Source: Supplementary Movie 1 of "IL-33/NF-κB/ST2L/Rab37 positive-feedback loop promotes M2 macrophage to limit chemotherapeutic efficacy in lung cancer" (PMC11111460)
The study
The authors study how macrophages respond to the danger signal IL-33, how its transmembrane receptor ST2L is expressed and moved inside the cell, and whether the small GTPase Rab37 has a part in this.

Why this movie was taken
It is the empty-vector control of a pair of live recordings; the other has RFP-tagged Rab37. RAW264.7 mouse macrophage cells were co-transfected with GFP-tagged ST2L (green) and the RFP-tagged empty vector (EV, red), which carries no Rab37. Yellow means green and red overlap. Single panel, time-lapse confocal imaging. The printed clock (h:min:s) runs from 00:00:00.000 to 00:02:44.266; the file contains repeated frames. Scale bar 20 µm. No cell outline or nucleus is labelled. The text does not say whether IL-33 was added for this recording. The movie was identified from file order and caption; no label in the frames names the vector.

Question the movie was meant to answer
How do the ST2L (green) and RFP (red) signals move over time, and do they overlap, in cells without tagged Rab37?

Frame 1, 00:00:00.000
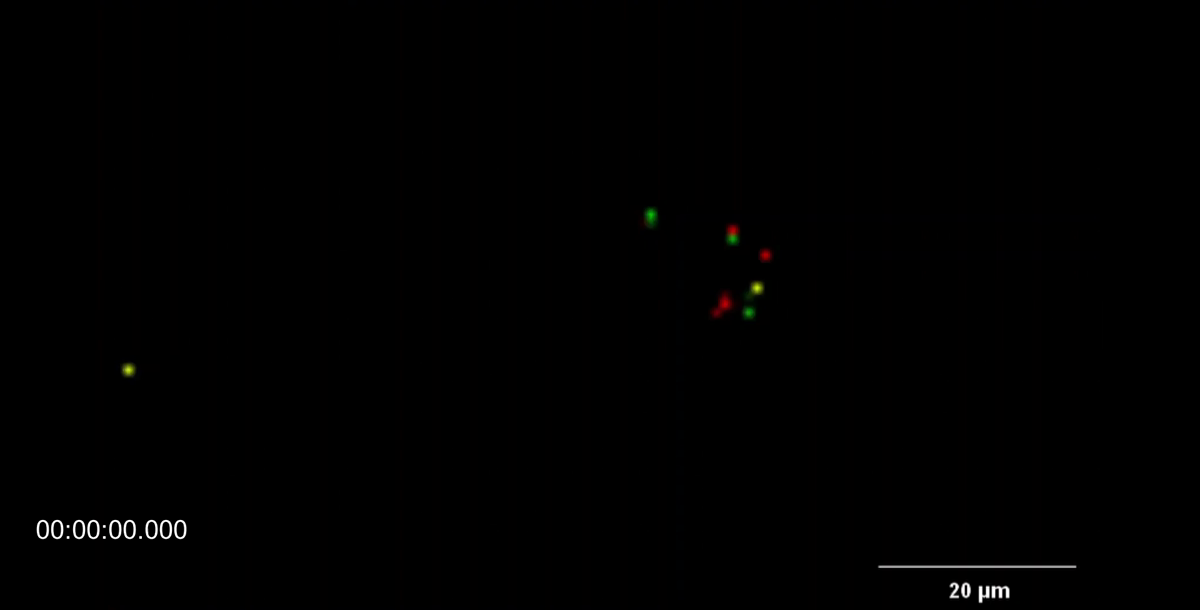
Macrophages sense IL-33, a danger signal released by damaged cells, through ST2L, a membrane receptor that pairs with IL-1RAcP and signals through MyD88. How strongly a cell can respond depends on how much ST2L reaches its surface, so delivery from the secretory pathway, endocytosis, recycling and degradation all matter. Rab GTPases direct such vesicle traffic, and the study asks whether Rab37 does so for ST2L. Here the RFP carries no Rab37, so this recording sets the baseline for movement and chance overlap; any endogenous Rab37 is unseen.

At the start, the detectable ST2L sits in a few discrete puncta, probably vesicles or endosomes, with no visible surface rim. Most puncta lie within about 12 µm of each other, a spread that would fit inside one RAW264.7 cell, though no outline confirms this. Some puncta carry only ST2L and others only RFP; one pair touches side by side, and one punctum in the group carries both. Another double-positive spot lies over 50 µm away, perhaps in another cell.

Untagged RFP would normally fill cytosol and nucleus, so its puncta may be aggregates or lysosomal RFP, with dim diffuse signal lost to display contrast. Overlap therefore cannot yet be read as shared transport; joint movement would be stronger evidence.

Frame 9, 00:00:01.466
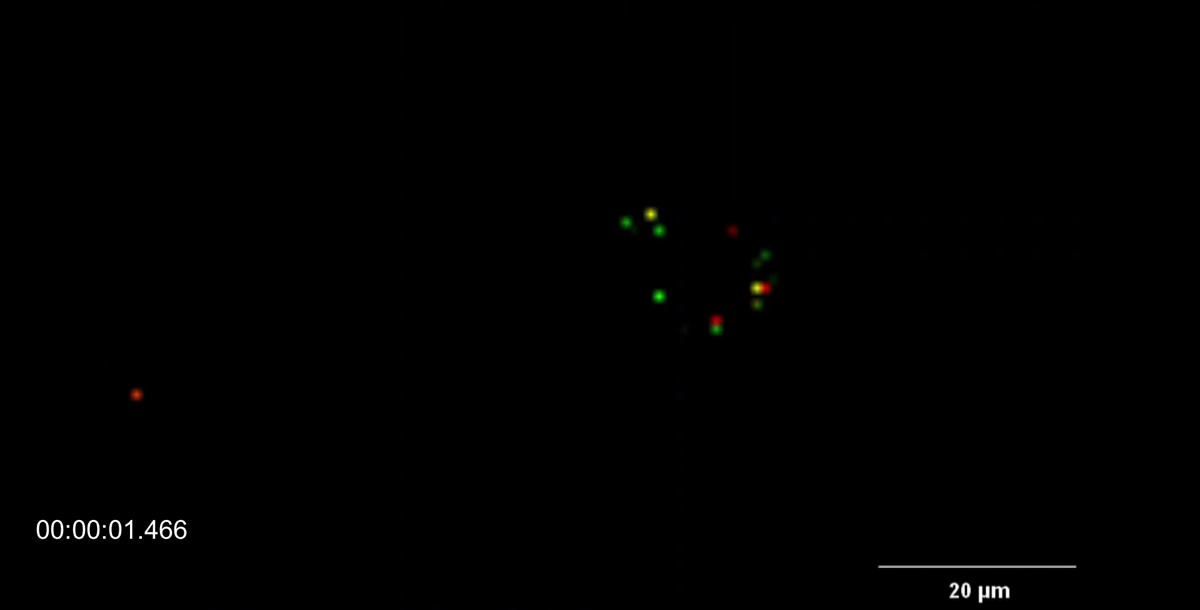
ST2L now appears at more sites, and the grouped puncta form a ring about 12 by 14 µm around an empty middle. This suits vesicles in the cytoplasm around an unlabelled nucleus, or just inside the edge of one RAW264.7 cell, though neither is marked.

Little of this change can be read as transport. The new bright ST2L-only punctum has no ST2L neighbour within about 7 µm at the start, far for a motor-driven vesicle, which usually covers about 1–2 µm per second. An RFP-only punctum lay in exactly that place at 0.4 s, so a fixed compartment, or several close together, detected first in one label and then in the other fits better than an arrival.

Near the ring's edge, a double-positive spot keeps its place, while another site goes from mainly ST2L to both signals. So quickly, overlap more likely reflects chance proximity or weak-signal flicker than cargo exchange. The isolated spot is the best candidate for movement: it shifts about 2.6 µm in two steps in the same direction, plausible for transport or for movement of another cell, while its ST2L falls relative to RFP too fast for degradation to be likely.

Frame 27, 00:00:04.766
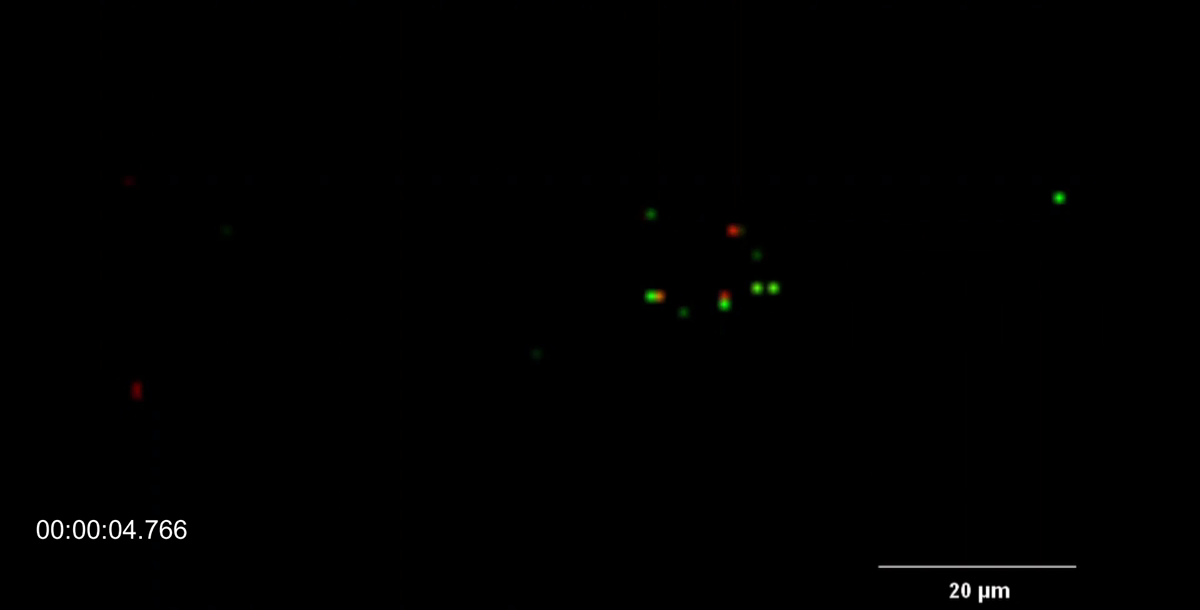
ST2L stays concentrated within the same cell-sized zone, but the puncta show little sustained transport. The most stable is at the ring's edge: its ST2L holds position for over 3 s, as expected of a tethered or slowly diffusing vesicle, while its RFP fades to little or none.

Elsewhere, one site switches from RFP to ST2L and back to mainly RFP. Real sorting would rarely reverse a vesicle's contents in seconds; compartments drifting through focus, or signal near the detection limit, fit better. An RFP–ST2L pair seems to shift about 2.5 µm inward, a motor-like speed. However, RFP already lay at that inner place at 0.0 s and ST2L alone at 2.9 s, so renewed detection of a fixed site is likelier than joint movement.

A bright ST2L punctum appears about 31 µm from the group, too far and too fast for transport from it; it may lie in another cell. The isolated RFP spot has stayed within about 1 µm since 1.5 s and shows no clear ST2L, so if it moves at all it is slower than a typical motor run.

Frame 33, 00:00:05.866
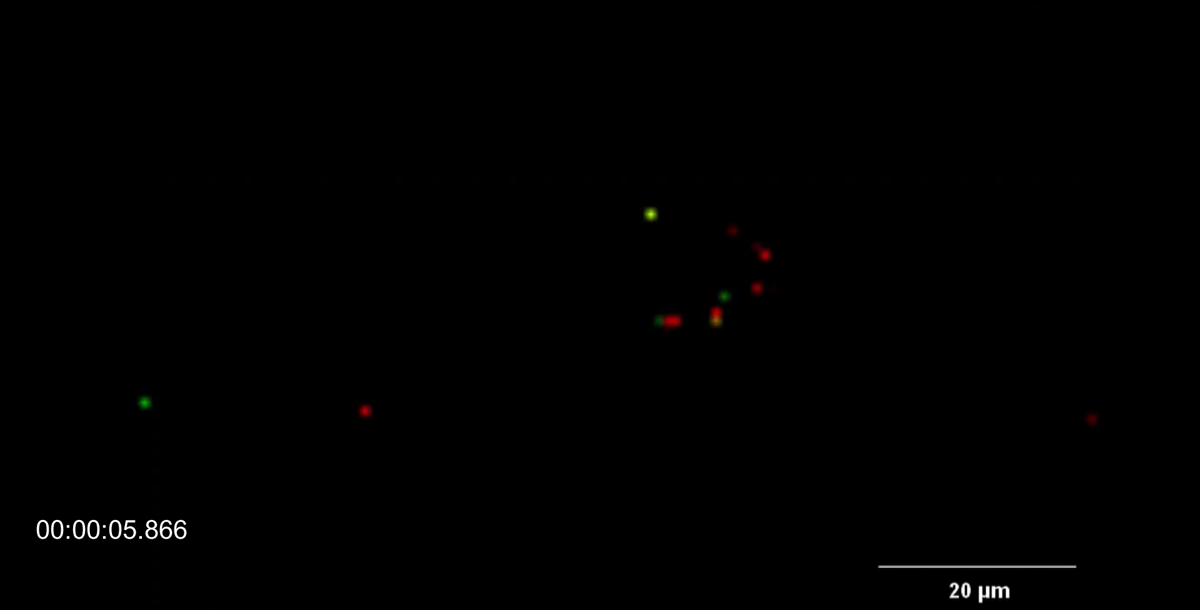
ST2L and RFP swap prominence across much of the group from one scan to the next, too quickly and in too many places for receptor degradation or cargo sorting. One ST2L-rich site at the edge becomes RFP-only while its neighbour nearly vanishes, yet the upper edge punctum stays put and becomes strongly double-positive. Compartments crossing focus or intermittent detection of weak signal still explain this best, so its overlap is not evidence of recruitment.

Two touching RFP–ST2L pairs look as if they had moved: similar pairs reappear about 2.6 and 1.9 µm away, a motor-like 1–2 µm/s. But both arrival places were already in use: one held both labels at 2.9 s, and the other held RFP with ST2L beside it at 1.5 s. One pair also leaves ST2L at its old site. Repeated detection of several fixed sites is therefore likelier than shared movement.

Far away, the RFP spot is replaced by ST2L about 1.4 µm on, in the direction of its earlier shift. A single slowly moving structure is possible, though its label has changed.

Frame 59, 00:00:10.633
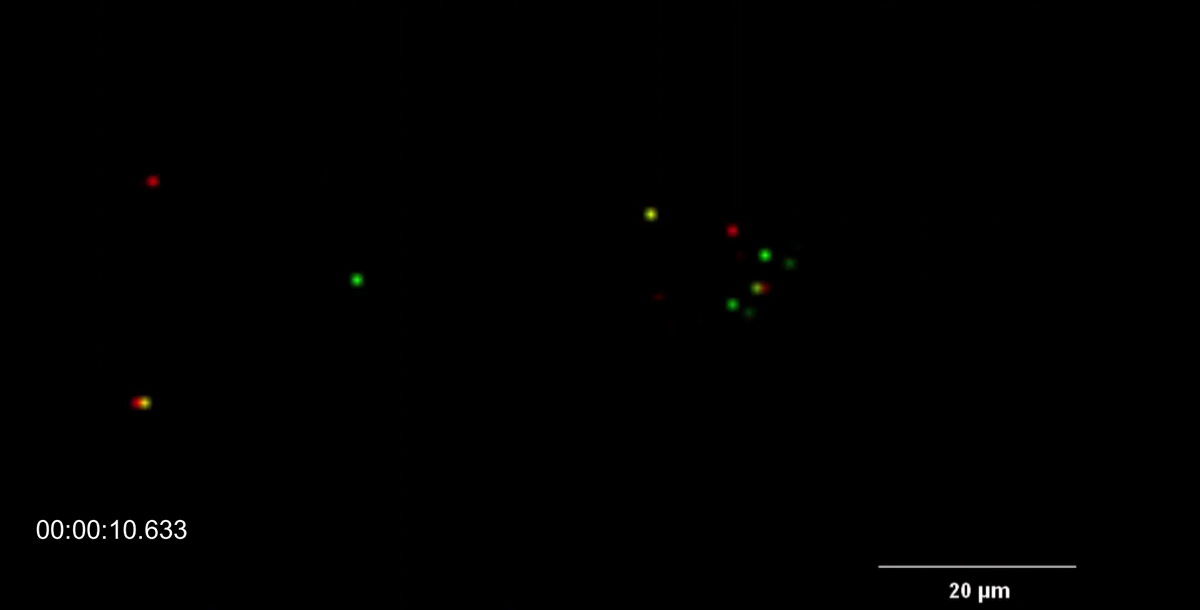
ST2L keeps appearing at the same few places while its overlap with RFP comes and goes, as expected of compartments held nearly in place but detected intermittently. The upper edge punctum is clearest: its ST2L stays put, while its RFP nearly disappears around 8.8 s and is back by 9.9 s. A stable vesicle would be unlikely to lose and reload cargo that fast. On the opposite side, one site goes from RFP to bright ST2L at the same position, and its neighbour gains ST2L beside RFP. The far ST2L site vanishes, then returns carrying both signals.

The pairs that seemed to move do not continue: by 7.3 s one has no clear successor, and the only candidate for the other has a different arrangement. The pattern changes only about every 1.4 s, so unchanged stretches such as 7.3 to 8.1 s are one scan held on display and do not show pauses. A second isolated spot appears about 22 µm from the first, carrying both labels at 8.4 s and RFP one grid step away at 9.9 s, which hints at a real structure there. So far, the group in this control shows transient coincidence, not sustained co-transport.

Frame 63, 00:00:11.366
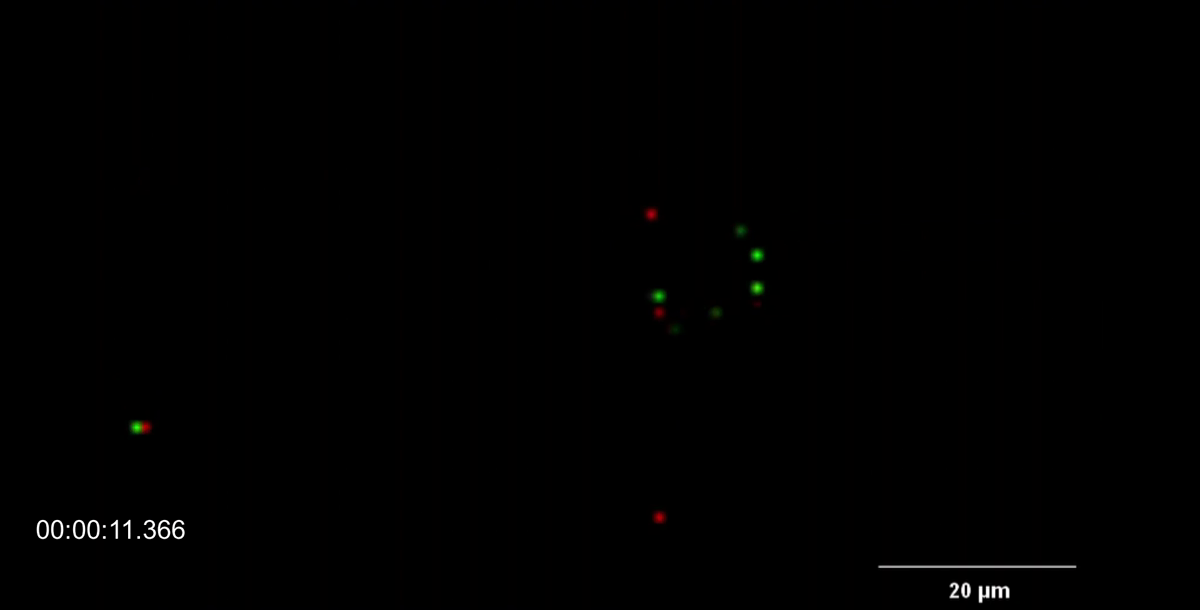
ST2L remains concentrated in the same cell-sized ring, consistent with compartments in the cytoplasm of one macrophage, but its partnership with RFP again dissolves. The upper edge site holds position while going from double-positive to RFP-only, reversing my earlier observation that its ST2L was the stable part. Opposite the bright ST2L sites, a faint RFP site becomes strongly ST2L-positive, with RFP about 2 µm away. Sorting or degradation would hardly act so fast, so intermittent detection still fits best.

The far pair reappears about 2.5 µm away, under 2 µm/s between scans, but its order changes from RFP beside double-positive to ST2L beside RFP, so it need not be the same vesicle pair. Even so, signal over 50 µm from the group has been found in 8 of the first 10 scans, and has shifted the same way, about 6 µm in 11 s. That recurrence supports a slowly moving structure there, probably in another cell.

Two other isolated spots vanish, and an RFP spot appears about 20 µm from the group; such lone spots may be detector noise. All spots fall on a grid of about 0.83 µm, so shifts of one step are unreliable.

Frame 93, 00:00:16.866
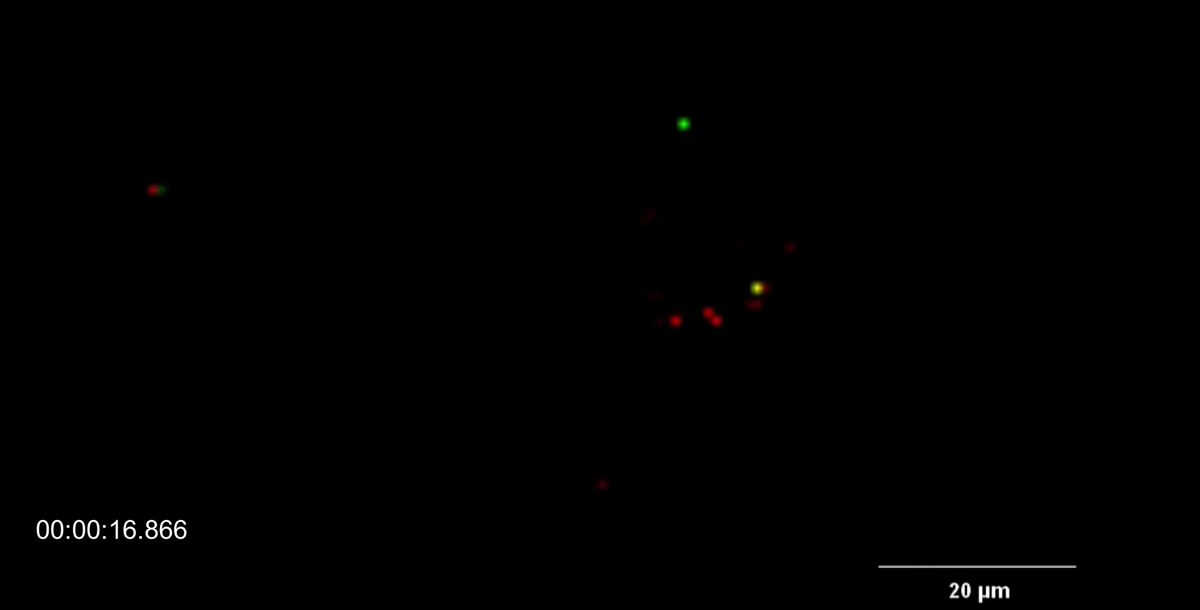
ST2L and RFP now stay together longer than before, but at a fixed place. On the ring's edge opposite the upper edge site, one punctum goes from mainly ST2L to RFP only, then carries both by 13.9 s and remains double-positive without moving through 16.9 s, with RFP beside it. The upper edge site also carries both from 13.2 to 16.1 s, then almost disappears. The identical 13.9 and 15.0 s patterns count once, but this still corrects my view that overlap here is only fleeting. A tethered endosome or lysosome holding both proteins could explain it; so could adjacent unresolved vesicles or an autofluorescent lysosome. It needs no tagged Rab37.

Elsewhere, most ST2L drops out between 16.1 and 16.9 s, and RFP appears where ST2L had been along the lower ring. Such group-wide loss is too fast for degradation. The bright ST2L spot nearly 10 µm outside the ring would need about 7 µm/s between scans, so it probably entered focus or is noise.

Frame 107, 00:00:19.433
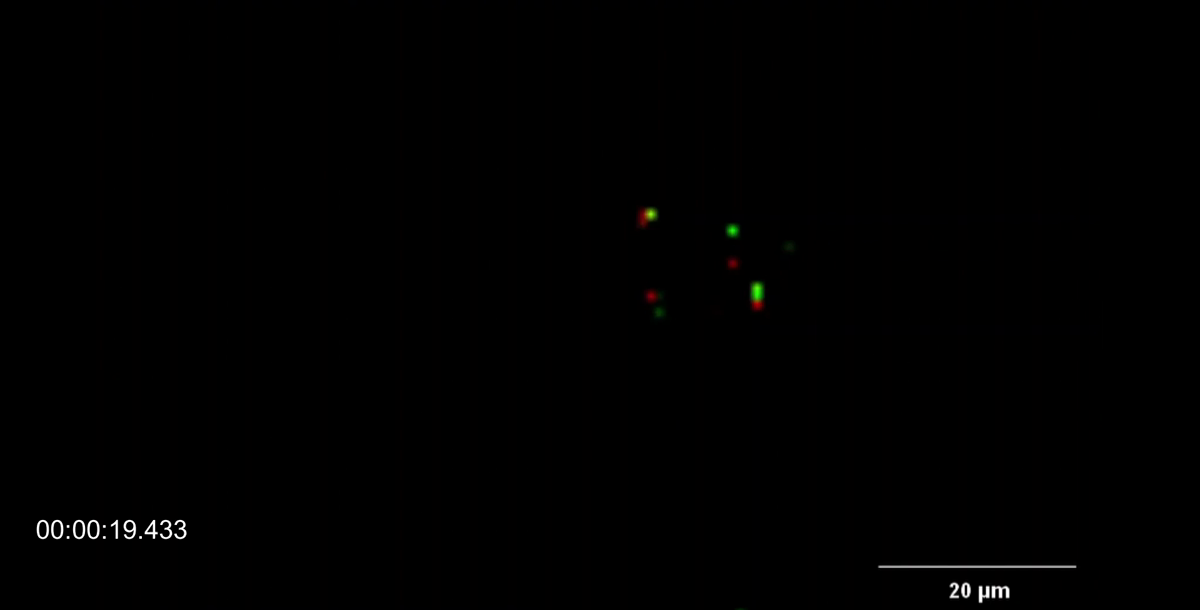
ST2L returns to the cell-sized group as abruptly as it left, confirming that its loss at 16.9 s was not receptor degradation; a cell could not resynthesize and deliver the receptor that quickly. The whole change falls between 17.2 and 18.3 s. The unchanged patterns before and after it may be repeated images, so they do not show tethered vesicles.

The long-lived double-positive site keeps its ST2L but loses most of its RFP. Its ST2L now stretches about 0.8 µm toward RFP at its end, which fits adjacent compartments better than one stable compartment holding both. The upper edge site instead regains ST2L and is double-positive again, so overlap recurs at fixed places without tagged Rab37.

The outlying ST2L spot vanishes, and the new one inside the group is nearly 12 µm away, too far for transport. An RFP spot appears on the inner side of the ring's right arm, roughly in line with places where signal was seen before. The middle itself stays empty, so a nucleus or other excluded space there remains possible.

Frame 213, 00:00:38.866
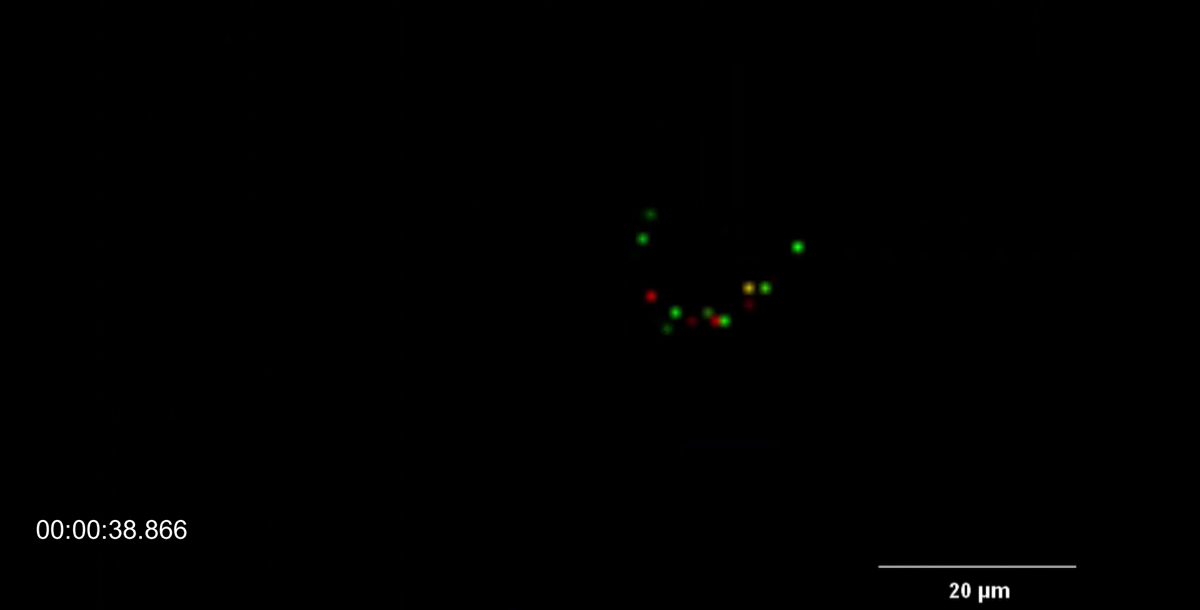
ST2L remains confined to one cell-sized zone, now tracing an open arc about 16 by 12 µm with an empty middle. Its return to this outline for nearly 39 s argues that the grouped signal is cellular. A dim, continuous band at the cell edge or around the nucleus, detected only in patches, could look like this, as could separate vesicles; my early statement of no surface rim was therefore too firm. More ST2L sites are detected now than at 37 s, but numbers rose and fell on the way, so this is not receptor accumulation.

Overlap comes and goes at fixed sites. On the arc's left side, one place reads both labels at 30.8 and 31.9 s, ST2L at 33.4 s, both at 34.8 s, RFP at 36.3 s, both at 37.8 s and RFP alone at 38.9 s. Across the ring, two spots 1.6 µm apart exchange which is double-positive between 29.3 and 38.9 s. Intermittent detection suits such reversals better than cargo exchange.

Signal also recurs over 50 µm away. One far structure has moved nearly 7 µm in one direction since the start, about 0.3 µm/s, reaching its last place at 22.4 to 23.8 s in RFP after appearing in both labels on the way. Another stays within about 2 µm, RFP-only at 25.3 s and double-positive at 33.4 s. A second cell now seems likely.

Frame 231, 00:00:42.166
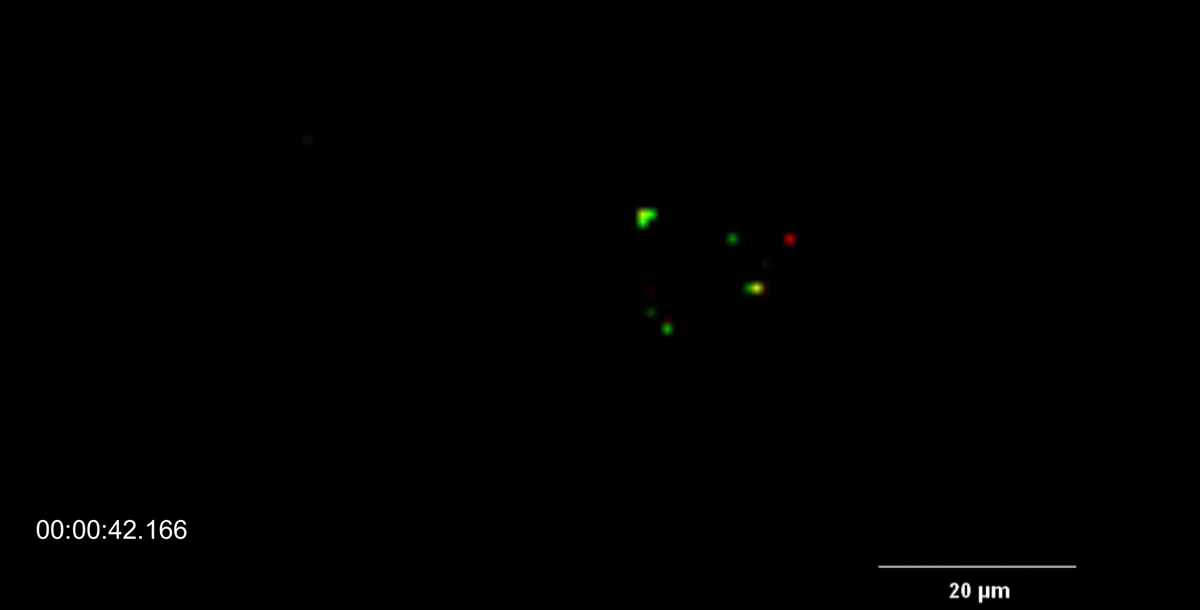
ST2L is briefly concentrated at the upper edge of the cell-sized zone: a pair by 40.3 s, then an L-shaped patch about 1.6 µm across by 41.8 s. Each of the three places in that patch has shown ST2L separately before, so the patch probably marks a fixed cluster of compartments or a membrane fold whose parts are detected together this time. Two scans cannot show clustering or endosome enlargement. Most of the lower arc drops out meanwhile, but it cannot have supplied the patch, since vesicles would need to cover about 10 µm in 1.5 s. RFP is strong at only one corner of the patch, so most of this ST2L lacks strong RFP.

Across the zone, overlap persists at one place while the balance shifts from RFP-rich to ST2L-rich. The gap between the two sites I described as exchanging overlap is now double-positive, so they may be one extended compartment or a tight cluster. The identical final patterns do not prove stability.

